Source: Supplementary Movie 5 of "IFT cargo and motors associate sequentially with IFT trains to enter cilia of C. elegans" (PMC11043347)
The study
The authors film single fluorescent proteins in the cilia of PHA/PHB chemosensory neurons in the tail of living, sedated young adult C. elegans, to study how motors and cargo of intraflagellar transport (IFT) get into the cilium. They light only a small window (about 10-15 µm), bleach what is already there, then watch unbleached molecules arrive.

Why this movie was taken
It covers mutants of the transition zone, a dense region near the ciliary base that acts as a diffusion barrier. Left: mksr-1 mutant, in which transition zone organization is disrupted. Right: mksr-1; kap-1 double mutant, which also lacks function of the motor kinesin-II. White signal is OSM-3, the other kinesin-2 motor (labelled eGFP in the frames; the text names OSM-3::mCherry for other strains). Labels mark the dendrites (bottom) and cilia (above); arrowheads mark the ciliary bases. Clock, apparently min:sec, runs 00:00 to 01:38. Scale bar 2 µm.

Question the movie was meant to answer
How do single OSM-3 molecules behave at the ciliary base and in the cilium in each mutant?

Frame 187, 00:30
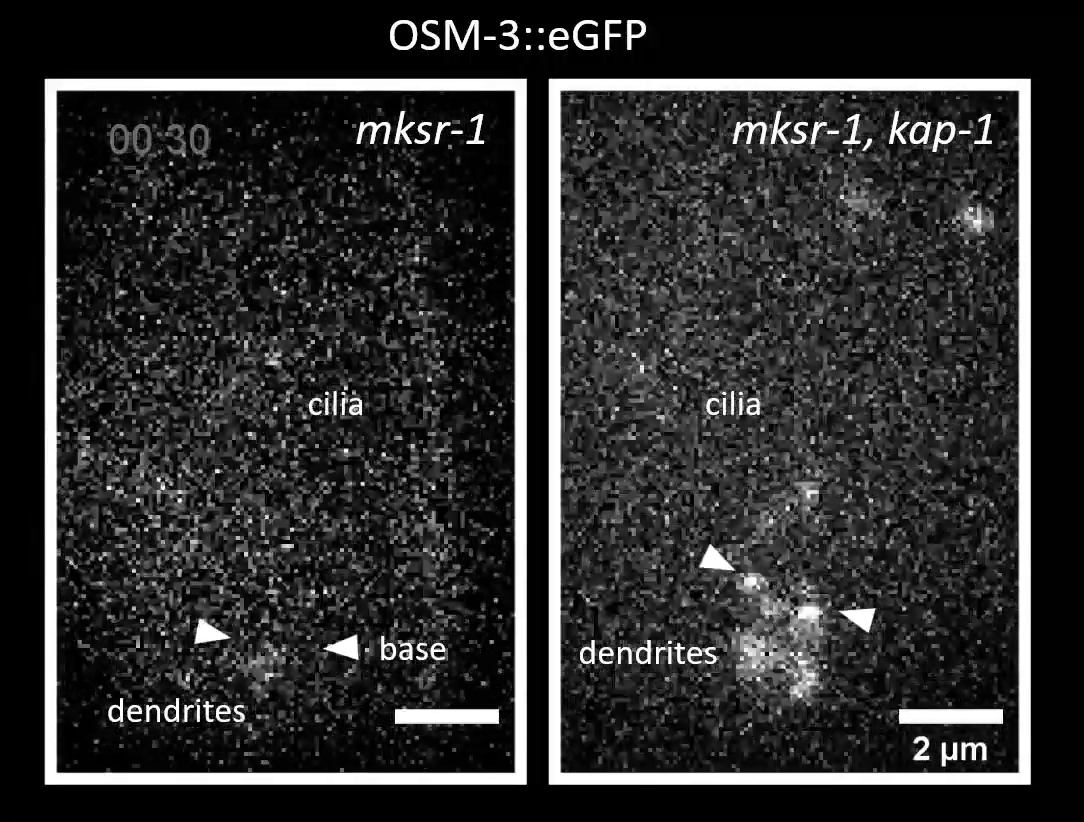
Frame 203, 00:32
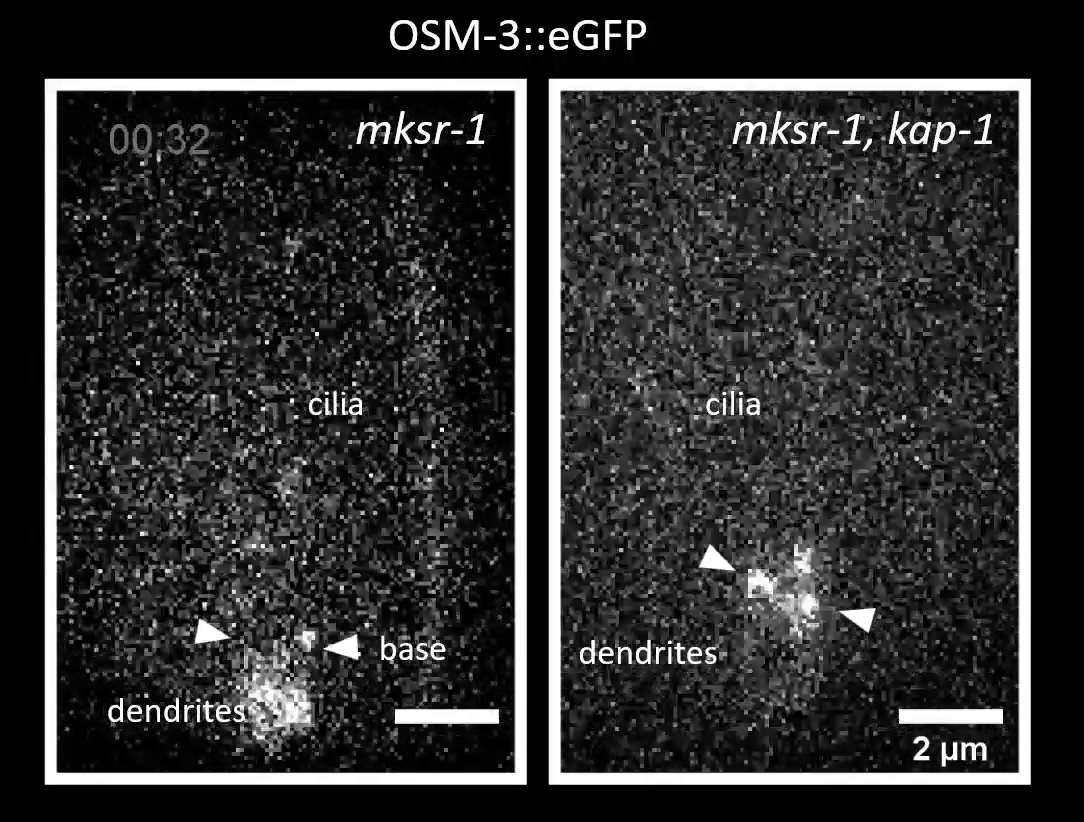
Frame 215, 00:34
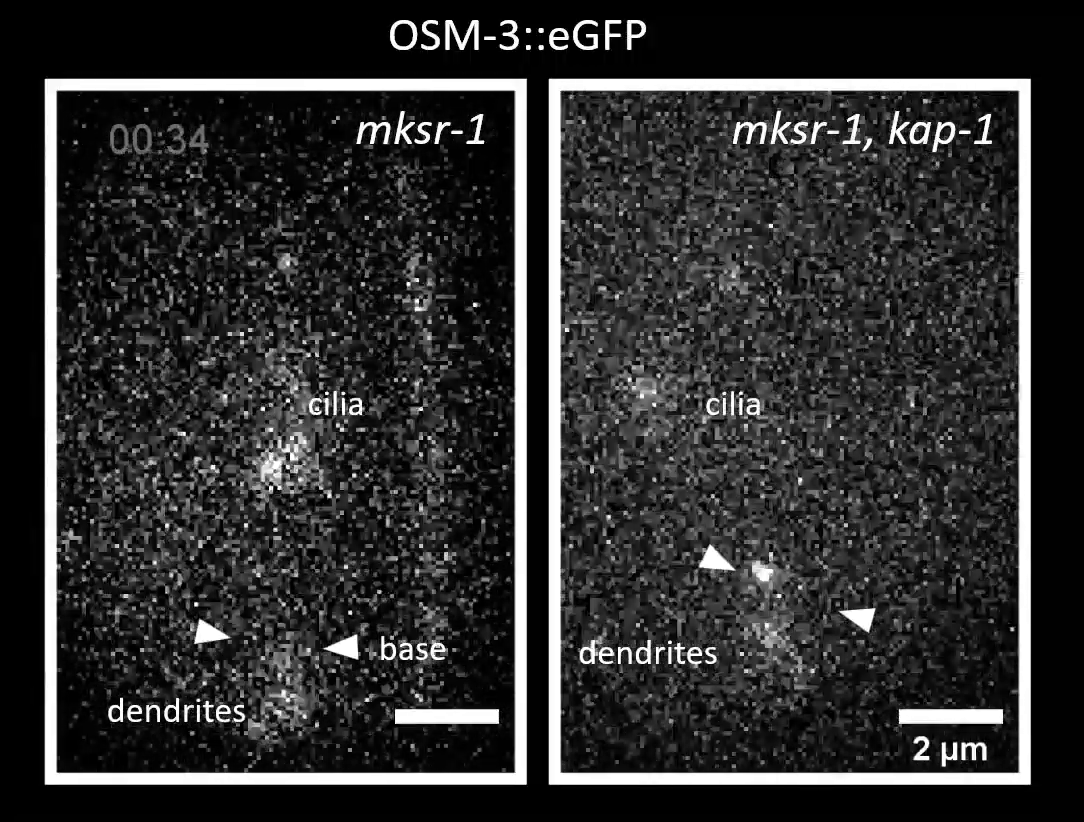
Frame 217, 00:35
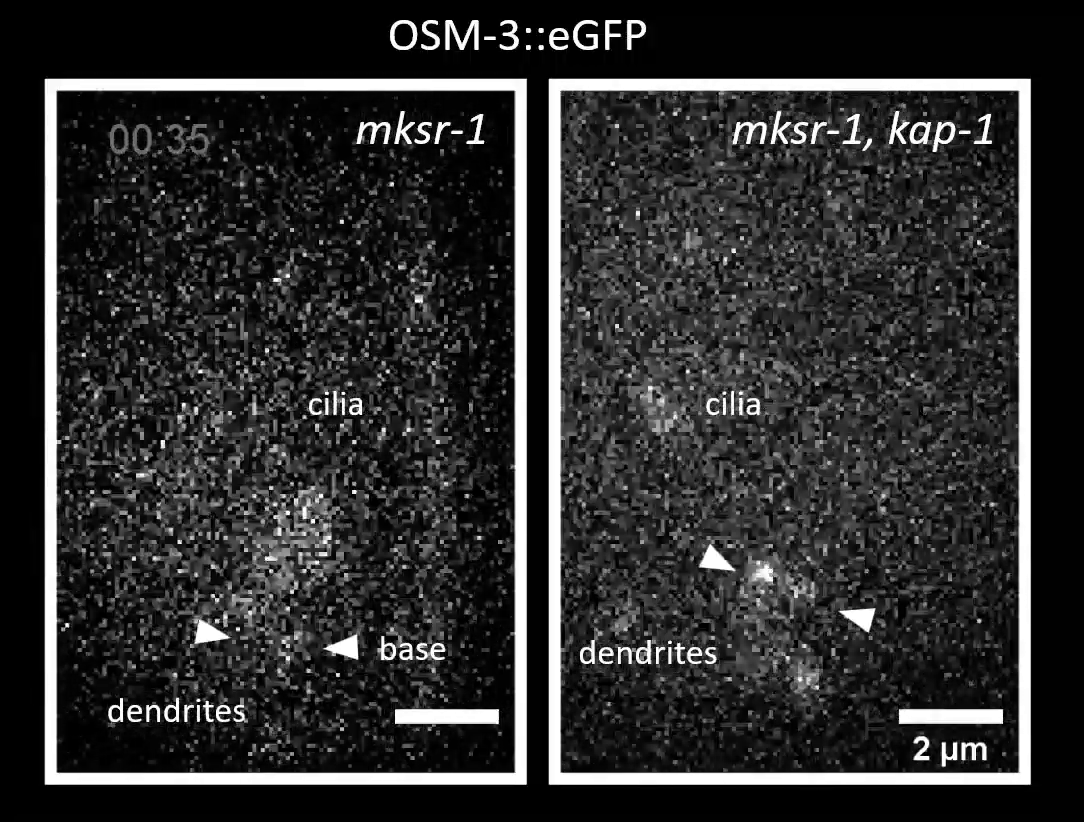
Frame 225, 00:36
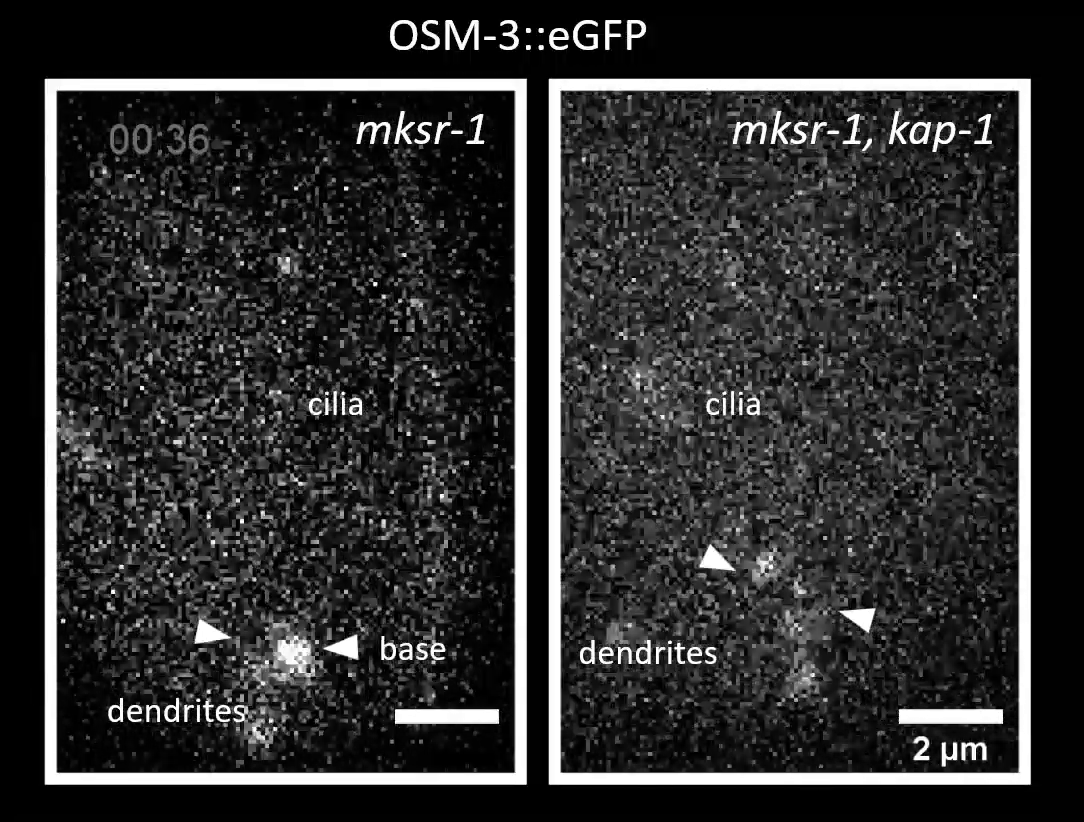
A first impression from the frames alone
A broad OSM-3 patch appears inside the cilium too fast to have walked there. Seen: about 0.3 s after signal occupied a base, the base is dim and a diffuse patch lies about 3.4 µm up the cilium; at 00:35 diffuse signal lies lower. No kinesin moves that fast. Inference: unbound OSM-3 may slip through a loosened gate and diffuse. Two cautions: one-dimensional diffusion of that distance in that time needs roughly 20 µm²/s, high for a kinesin dimer, and the patch looks about 1 µm wide, more than a single cilium should blur laterally. Defocus, two neighbouring cilia, or a particle just outside the cilia are therefore live alternatives.

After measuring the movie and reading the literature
Brief blurry glow over cilium, cause unproven
A blurry glow flashed once, for two images, over the cilia of one gate-mutant worm; it is mostly far wider than sharply focused motors there and would have to travel faster than free GFP does in cilia, so out-of-focus or neighbouring material is likelier than a motor slipping through the gate, although which side of the ciliary membrane it was on could not be tested.

What decides the question is missing: there is no membrane marker, z-stack or defocus calibration, and the frames between the images were not decoded. This is one event, in two images, from one mksr-1 animal.

The patch is real. At frame 213 the base is bright; at 215 a patch is centred 3.8 µm higher; at 217 it is 1.6 µm lower; at 219 it is gone. In its own strip it ranks first of 303 images both times, though other frames approach it when the whole shaft is summed.

Its width argues against an in-focus motor confined to one cilium. Eight of nine strips across the patch have a lateral sigma of 0.33-0.65 µm; all ten walking-motor strips are 0.11-0.29. The exception, a 0.15 µm strip in 215 on the right cilium, counts against my reading. A walker further up stays sharp in the same two images, so focus did not jump. Two lit cilia fit worse than one broad blob, clearly only in 217. In 217 the light beyond the right cilium is the highest of 303 images; in 215 that excess is weak.

If one molecule made the jump it would need about 22 µm²/s, against 3.6 for free GFP in primary cilia and 1.68 for kinesin-II in Chlamydomonas flagella. A second molecule, or one just released from a train, would escape this argument.

The controls are mixed. Off-cilium broad blobs occur in the same panel, in wild type and in kap-1. The double mutant shows one similar base-then-patch sequence, its patch about 0.7 µm off the visible axis. But this event is the strongest broad one in its panel, the dendrite dims as it appears, and base signal that high occurs in only 7.9% of frames, all compatible with transfer. A double-mutant walker also broadens to 0.64 µm distally, so breadth alone does not place light outside a cilium.

I put out-of-focus or extra-ciliary material at about 60%, OSM-3 already in the cilium and diffusing at 15%, and passage through the mutant gate at 13%. Nothing here links the patch to mksr-1: a wild-type patch also sits just past the base.

The paper states that OSM-3 can diffuse through the transition zone, shows faster recovery in mksr-1 and analyses only docked or directed tracks, so it neither reports nor excludes this event. Kinesin-2 diffusion within cilia is already published. Seen: the patch, its width and timing. Untested: its compartment, identity and cause.

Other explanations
A. Free OSM-3 passing the mksr-1 gate (first reader), ~13%. For: over the cilia; follows a bright base that dims; authors say OSM-3 can diffuse through the transition zone and FRAP is faster in mksr-1. Against: width, light beyond the right cilium, D~22 µm²/s for a single molecule, sudden loss. Two different molecules could be involved, which weakens the speed argument. A wild-type patch just past the base (frames 333-334, sigma 0.39-0.44 µm) means such a patch need not be mksr-1 specific.
B. OSM-3 already in the cilium, released from a train and diffusing, ~15%. For: needs no jump from the base; 215 to 217 needs D~4 µm²/s, close to GFP; the narrow 215 strip sits on the right cilium. Against: width and displacement in 217.
C. Both cilia filled at once, ~5%. Fits worse in both frames, clearly in 217, modestly in 215 at the widest sigma.
D. Focus jump or animal movement, ~2%. The distal walker stays sharp and on track.
E. Compression or splice artefact, ~1%. Two images, no duplicates.
Something else, ~4%.

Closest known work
Nearest opened: PMC11043347 (source). Same: OSM-3 can diffuse through the transition zone and enters faster in mksr-1. Different: no multi-micron diffusive patch.
PMC5693955 (opened): KIF17, the OSM-3 homologue, uses the axoneme lumen for ~7% of inward and ~55% of outward movement in mammalian cilia; GFP D 3.6 µm²/s.
PMC5662288 (opened): kinesin-II diffuses in Chlamydomonas flagella at 1.68 µm²/s after leaving the tip.
PMC9300729 (opened): membrane channel OCR-2 in phasmid cilia, ~0.03 µm²/s.
PMC3765448 (abstract only): size exclusion for soluble entry.
Left as new: only the possible speed and breadth of one event, which is not established.

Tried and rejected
Splice or duplicate frames: none. Focus jump: walker sharp in both images. Two filled cilia: worse fit, clear only for 217. Lagged base-shaft correlation: no positive link, but biased by the filter, so not used. First blob screen stopped without a list, replaced by; several hits sit on granule-like objects, so no genotype rate was taken. Equal-area corridor test was mixed: off-axis blobs common on the left, strongest event on axis. The 219 y=435 fit (sigma 0.08) may be noise and is not used. Free-angle 2D fits gave centres only.

